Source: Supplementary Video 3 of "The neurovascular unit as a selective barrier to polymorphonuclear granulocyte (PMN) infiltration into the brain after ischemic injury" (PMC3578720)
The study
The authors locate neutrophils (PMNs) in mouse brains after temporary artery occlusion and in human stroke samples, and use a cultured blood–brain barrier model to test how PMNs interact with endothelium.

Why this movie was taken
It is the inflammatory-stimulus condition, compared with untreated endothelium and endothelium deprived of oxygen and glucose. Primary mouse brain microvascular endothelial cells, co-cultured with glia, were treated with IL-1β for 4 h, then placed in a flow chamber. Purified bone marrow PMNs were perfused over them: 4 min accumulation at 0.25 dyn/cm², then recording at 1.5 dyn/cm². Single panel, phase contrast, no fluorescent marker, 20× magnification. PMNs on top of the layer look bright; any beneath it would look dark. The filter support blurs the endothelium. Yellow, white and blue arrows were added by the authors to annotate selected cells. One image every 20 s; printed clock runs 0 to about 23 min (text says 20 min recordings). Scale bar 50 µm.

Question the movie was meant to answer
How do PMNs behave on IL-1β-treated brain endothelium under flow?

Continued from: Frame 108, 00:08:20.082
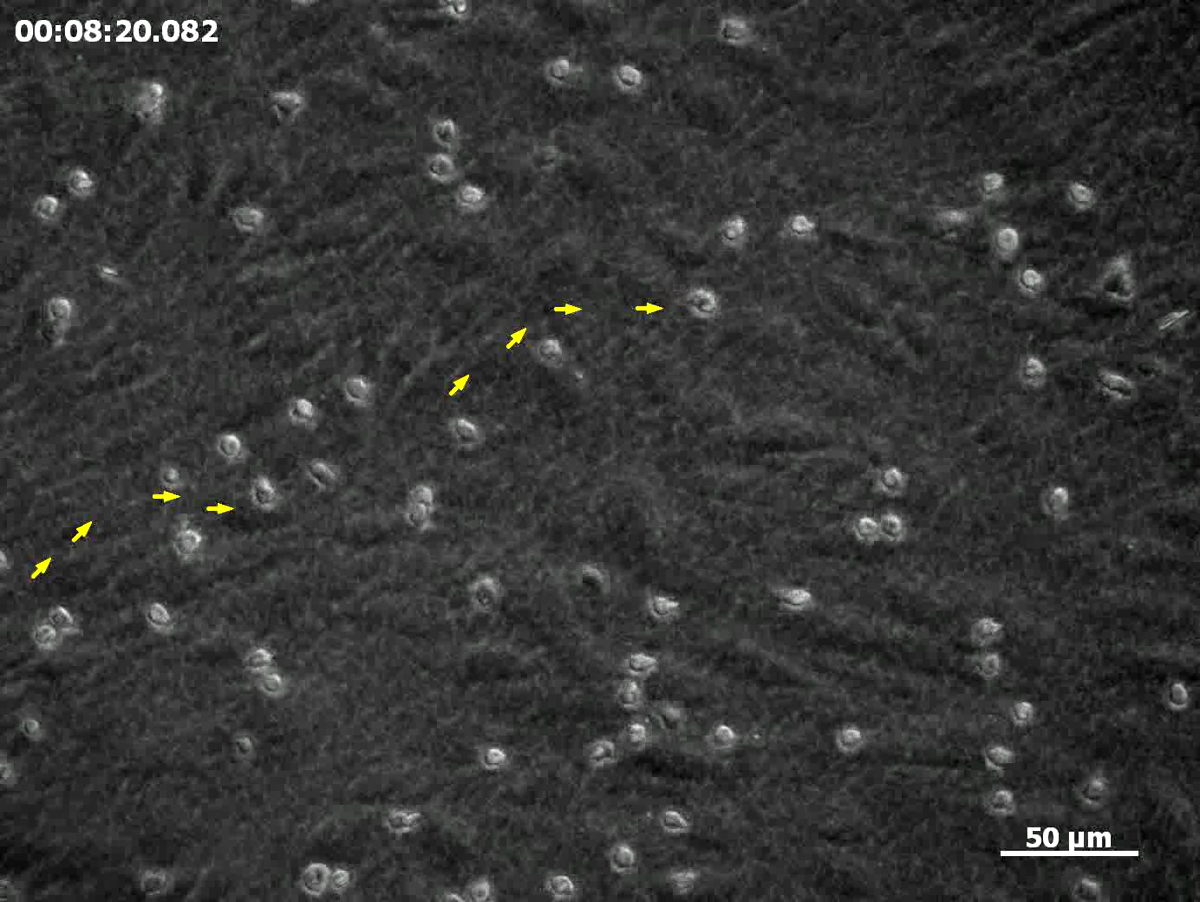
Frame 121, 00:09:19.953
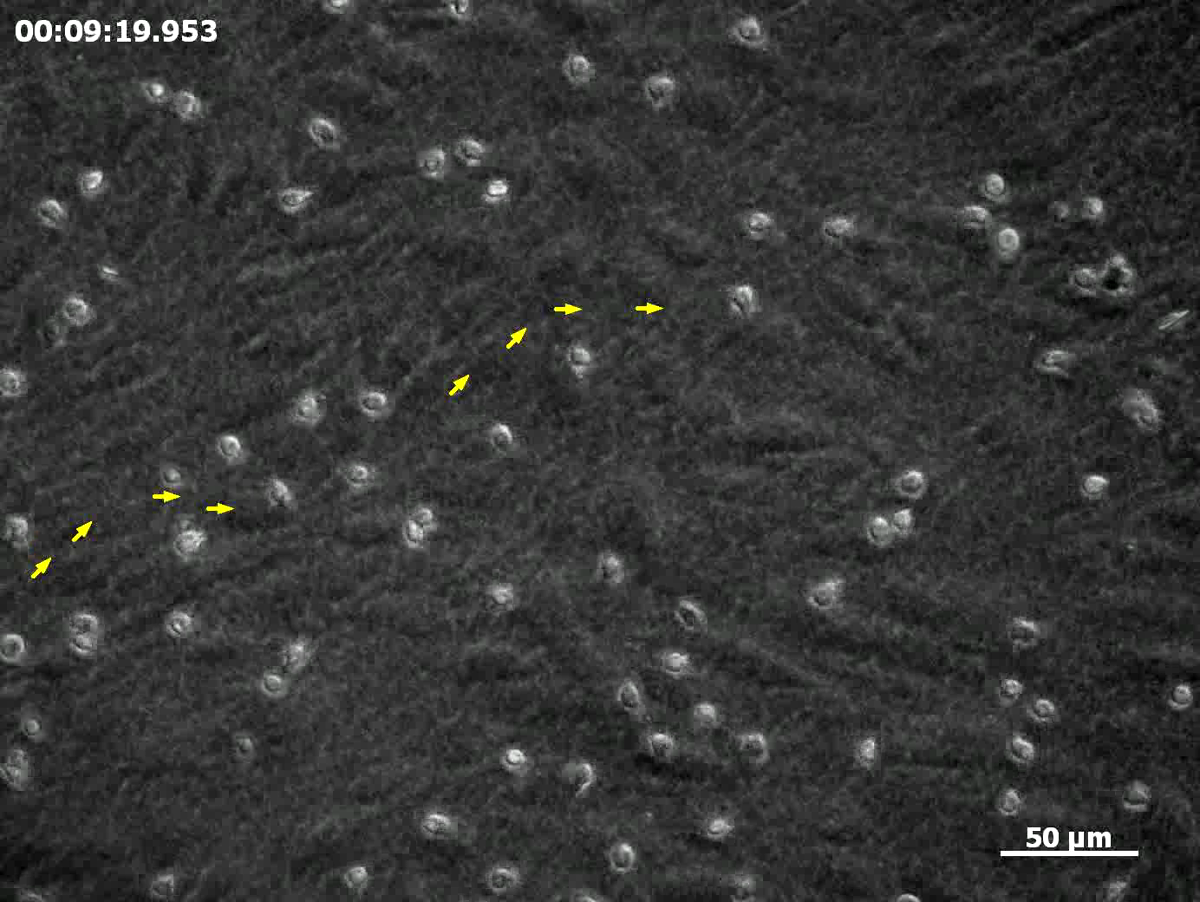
The neutrophils keep crawling on the luminal surface, and one shows the longest-lasting sign yet of possible crossing. The triangular dark cell near the downstream edge stays in place and keeps a dark centre through 9:20, now at least 100 s, while contracting into a lobed body with a bright margin. Partial insertion through the endothelium is possible, but so is strong flattening; its bright margin and lack of onward movement leave completed crossing unproven. A bright neighbour covers about 20 µm and has reached it by 9:00, whether by chance or attraction.

Other dark phases reverse. A cell just above this pair darkens and elongates at 8:40–9:00, then a bright cell is back there by 9:20, and the dark cell leaving the cluster brightens too, so it was probably still luminal.

The central arrowed cell advances about 14 µm but the edge one only 5 µm, while several neighbours stay fixed. Other crawlers enter from upstream, so numbers hold; no rolling cell is clear this time.

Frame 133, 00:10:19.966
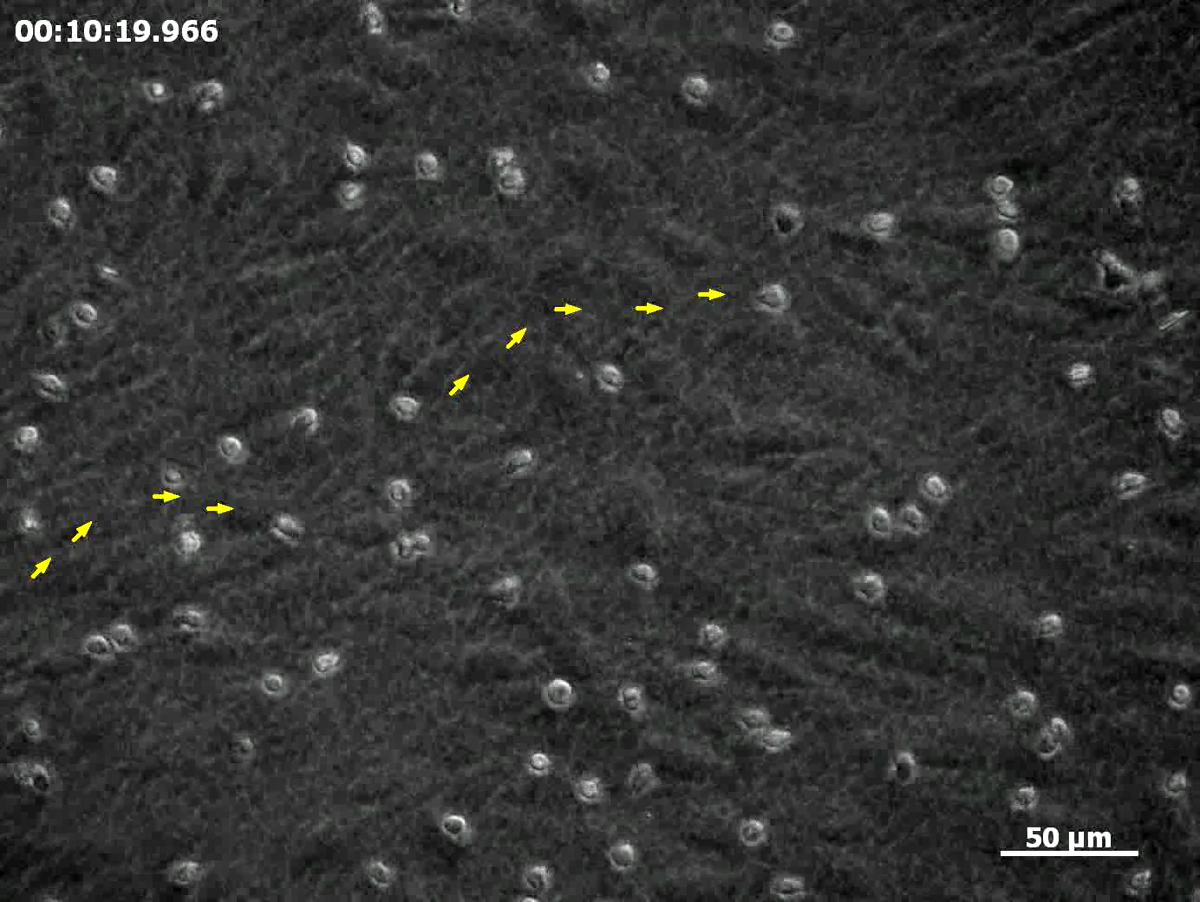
Most neutrophils keep crawling luminally, while one rolls past them without arresting. A bright, round cell first appears near the upstream edge and covers about 60–70 µm in each 20 s step, at 3–3.6 µm/s. This steady advance past adherent cells fits selectin-like tethers without full integrin arrest.

Crawling stays active: the central arrowed cell advances about 10 µm, while the edge one stretches, then becomes compact after moving about 13 µm mainly across the flow, so it is steering rather than just being pushed.

The dark cell near the downstream edge keeps its dark centre for about 160 s in total and becomes triangular again without moving on. Sustained flattening or partial insertion remains possible. In the lower group, another cell darkens by 9:40 and stays dim through 10:20 while shifting about 13 µm sideways and slightly upstream, making it a better crossing candidate, still unproven. A crawler near the central arrowed cell darkens only at the end, too briefly to judge.

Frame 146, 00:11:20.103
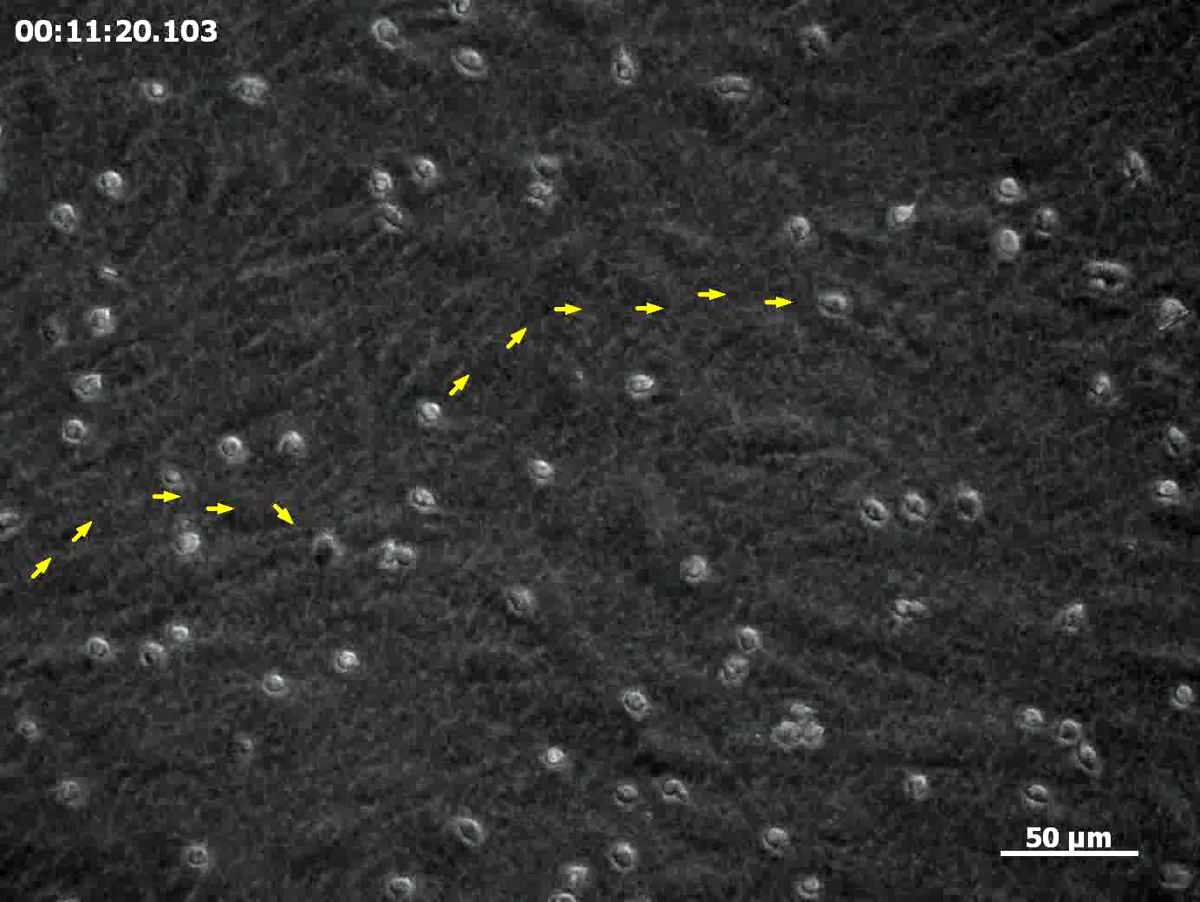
Most neutrophils keep crawling on the luminal surface, while the rolling one brakes until it probably stops against other neutrophils. Beyond the lower centre, the round, bright cell that had been rolling at 3–3.6 µm/s now moves only about 25–30 µm per 20 s step, roughly 1.2–1.6 µm/s, and brushes a neighbour as it slows. By 11:20 a third cell sits with an adherent pair, most likely this one. The slowing could mean more or longer-lived bonds to the endothelium. In other systems, L-selectin binding PSGL-1 tethers neutrophils to each other; simple obstruction could also explain the stop. A blurred cell passing at 11:00 is probably unbound or barely tethered.

The central arrowed cell speeds up, covering about 22 µm, and the edge one covers about 15 µm, darkening only at the end.

My lower-group crossing candidate brightens by 10:40, so it was probably still luminal. Other dark phases also reverse, including that of the crawler near the central arrowed cell. The cell near the downstream edge keeps a dark centre after about 220 s and elongates in place, still consistent with flattening or partial insertion rather than completed crossing.

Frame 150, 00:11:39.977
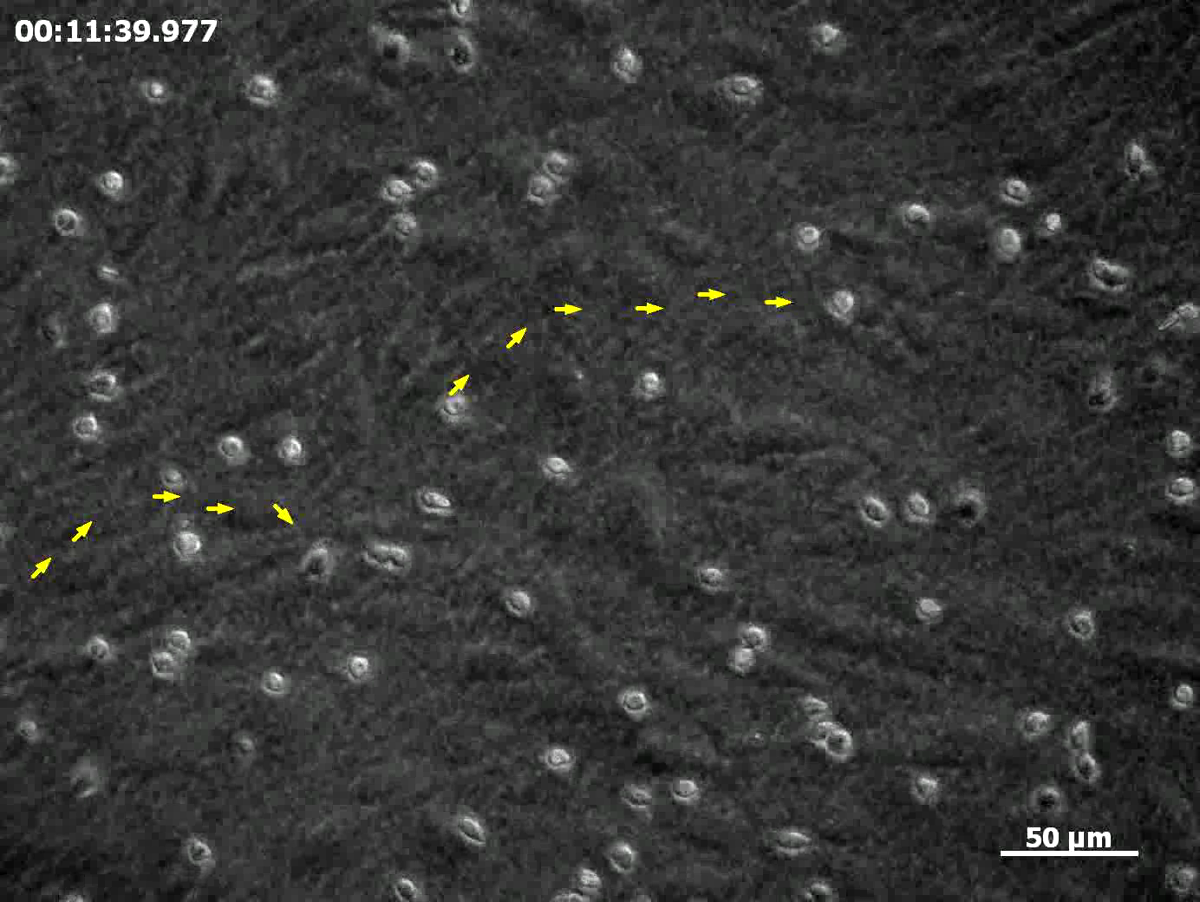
Most neutrophils keep crawling on the luminal surface over these 20 s, with no clear roller, and speeds differ widely between neighbours. The central arrowed cell advances only about 3–4 µm, while the bright cell near the start of its track covers about 10 µm and several others stay almost fixed. This spread at the same shear probably reflects how quickly each cell makes and releases its integrin bonds. The three-cell group that probably caught the roller shifts downstream and loosens into a staggered chain, but its members remain close together, consistent with cell–cell tethering or obstruction.

The edge arrowed cell shifts about 5 µm, partly against the flow, and keeps its dark centre while its margin brightens. Several other bright cells, near the upstream top and along the downstream side, turn dark only now. Flattening or probing is likely, and crossing cannot be judged from one step. The long-dark cell near the downstream edge stays in place after about 240 s, so partial insertion remains possible but unproven.

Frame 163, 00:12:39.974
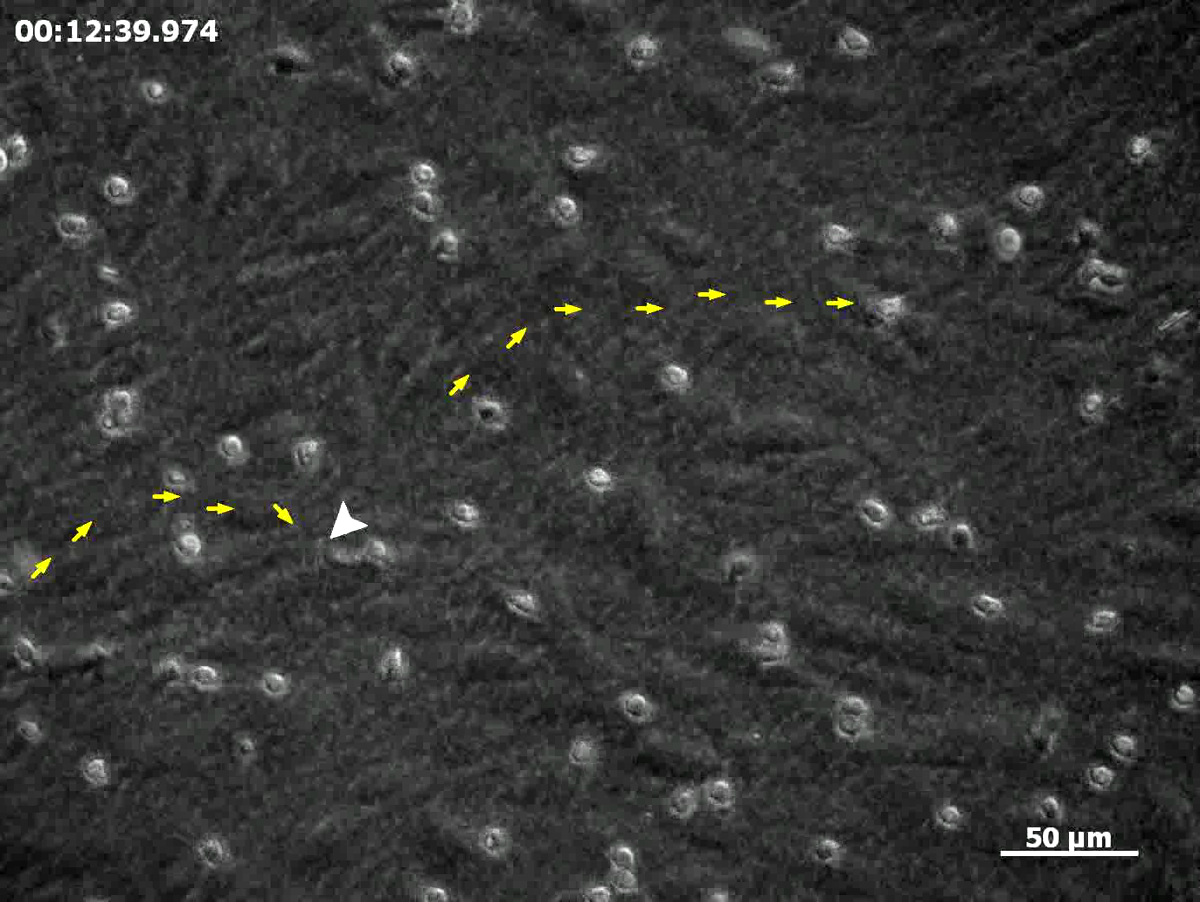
Two neutrophils now seem to be passing through the endothelium. The edge arrowed cell stops crawling, its bright outline shrinks between 12:00 and 12:20 beside the new arrowhead, and by 12:40 no distinct bright body remains there. Loss in place fits a cell withdrawing its luminal part through a small opening, so its dark centre at 11:20–11:40 may have been early insertion. A dim shape joined to the neighbouring pair leaves displacement against those cells possible. The second case is clearer: in the lower upstream part of the field, a stationary neutrophil is still round at 11:40, shrinks to a bright streak by 12:00, and by 12:40 has left mainly an irregular dark body just beside it.

Most other neutrophils keep crawling on top: the central arrowed cell advances about 16–17 µm and ends with an irregular outline, while several round cells stay fixed. A crawler near the upstream top has been dark-centred since 12:20 but keeps a bright rim, so it may only be flattened. Near the downstream edge, the lobed cell stays in place with a dark centre, but a dark cell below it brightens, so darkening alone remains reversible.

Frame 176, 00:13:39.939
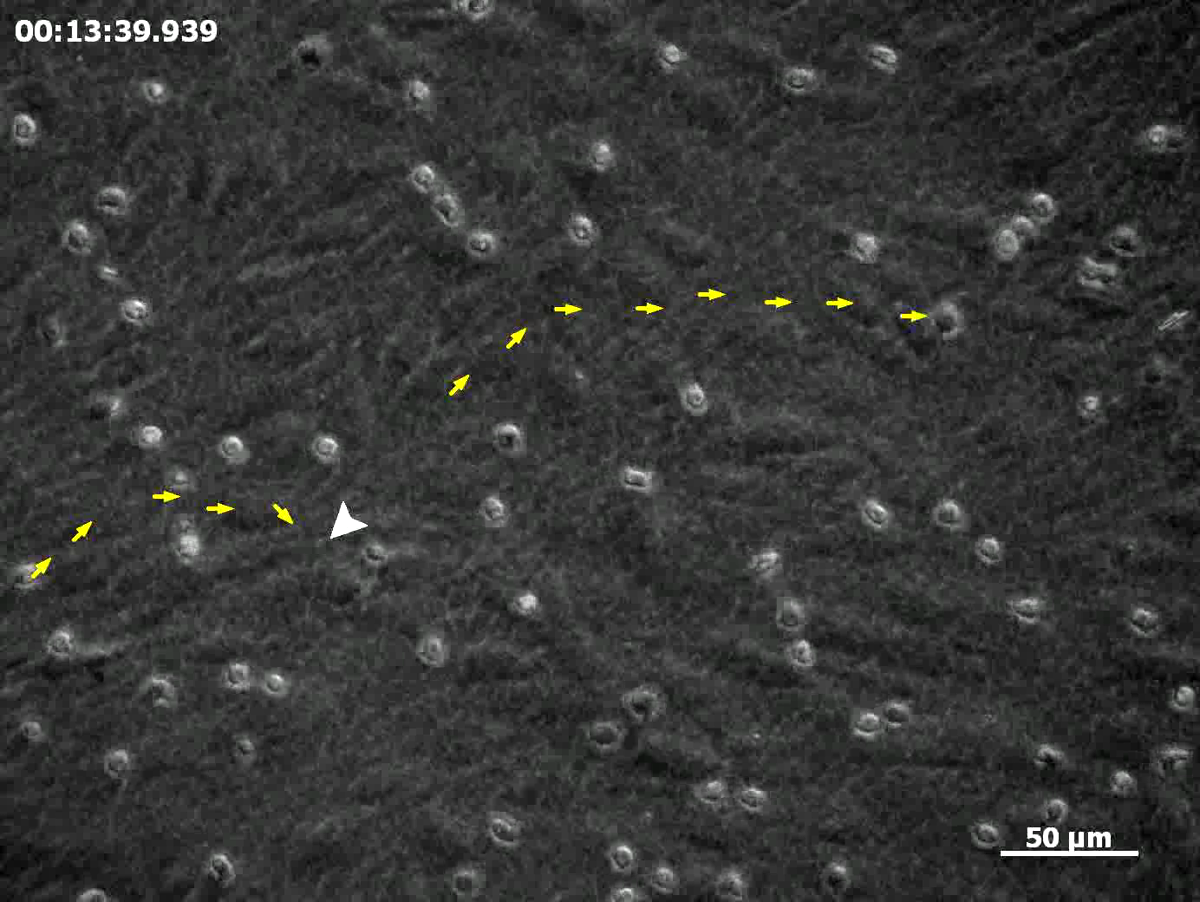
At the edge arrowhead, two neutrophils have very probably gone beneath the endothelium. At 12:20 three bright cells sat there, the arrowed one and a touching pair; from 13:00 only one remains. Beside it lies a faint, irregular dark area, which by 13:40 has resolved into two separate low-contrast bodies. I cannot say which body is the arrowed cell, but two bright cells lost and two dark bodies gained is stronger evidence than either alone. The lower upstream cell likewise persists as a dark body, with no bright part returning, while another crawler arrives on top of the same spot.

The crawler near the upstream top stays dark for about 80 s while moving some 9 µm, but its bright rim persists, so flattening remains likely. The dimmed cells in the lower centre are ambiguous for the same reason, and the dark crawler near the start of the central track partly brightens by 13:40.

The other neutrophils stay luminal and motile. The central arrowed cell covers about 22 µm, darkening late. Several pairs separate, while another cell slips roughly 18 µm in 20 s and stops against a fixed neighbour. A bright, round cell appears only at 13:20, so it was probably loosely tethered.

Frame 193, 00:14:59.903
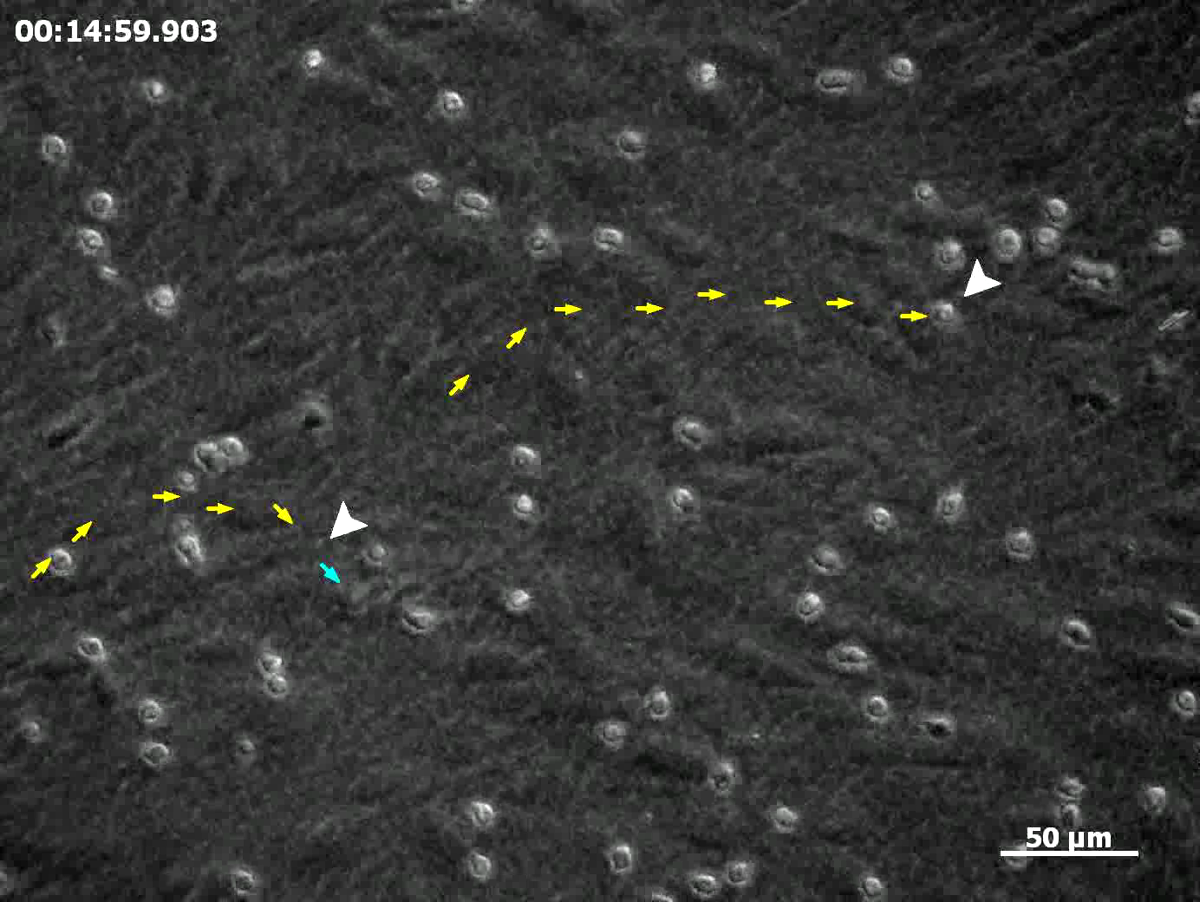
Crossing now shows at several sites. A small neutrophil near the downstream edge stays in place while its bright body shrinks to a dot by 14:20, leaving an irregular dark patch by 15:00, as expected if it withdraws its luminal part through the endothelium. Near the upstream edge, a neutrophil that has been dark since 14:00 elongates and moves about 15 µm against the flow between 14:20 and 15:00; such persistent upstream movement in the dark state suggests active subendothelial crawling. At the edge arrowhead the two low-contrast bodies stay separate, and the authors' new arrow follows one of them.

The central arrowed cell, which covered 22 µm in the previous minute, also stops. It brightens and becomes compact by 14:00, then shrinks beside the new arrowhead. Part of its body may already be below, but its remaining bright spot means passage is unfinished.

The dark crawler near the upstream top is round and bright again by 14:20, so it is still luminal, and the dim lower-centre cells recover too. Most others keep crawling luminally.

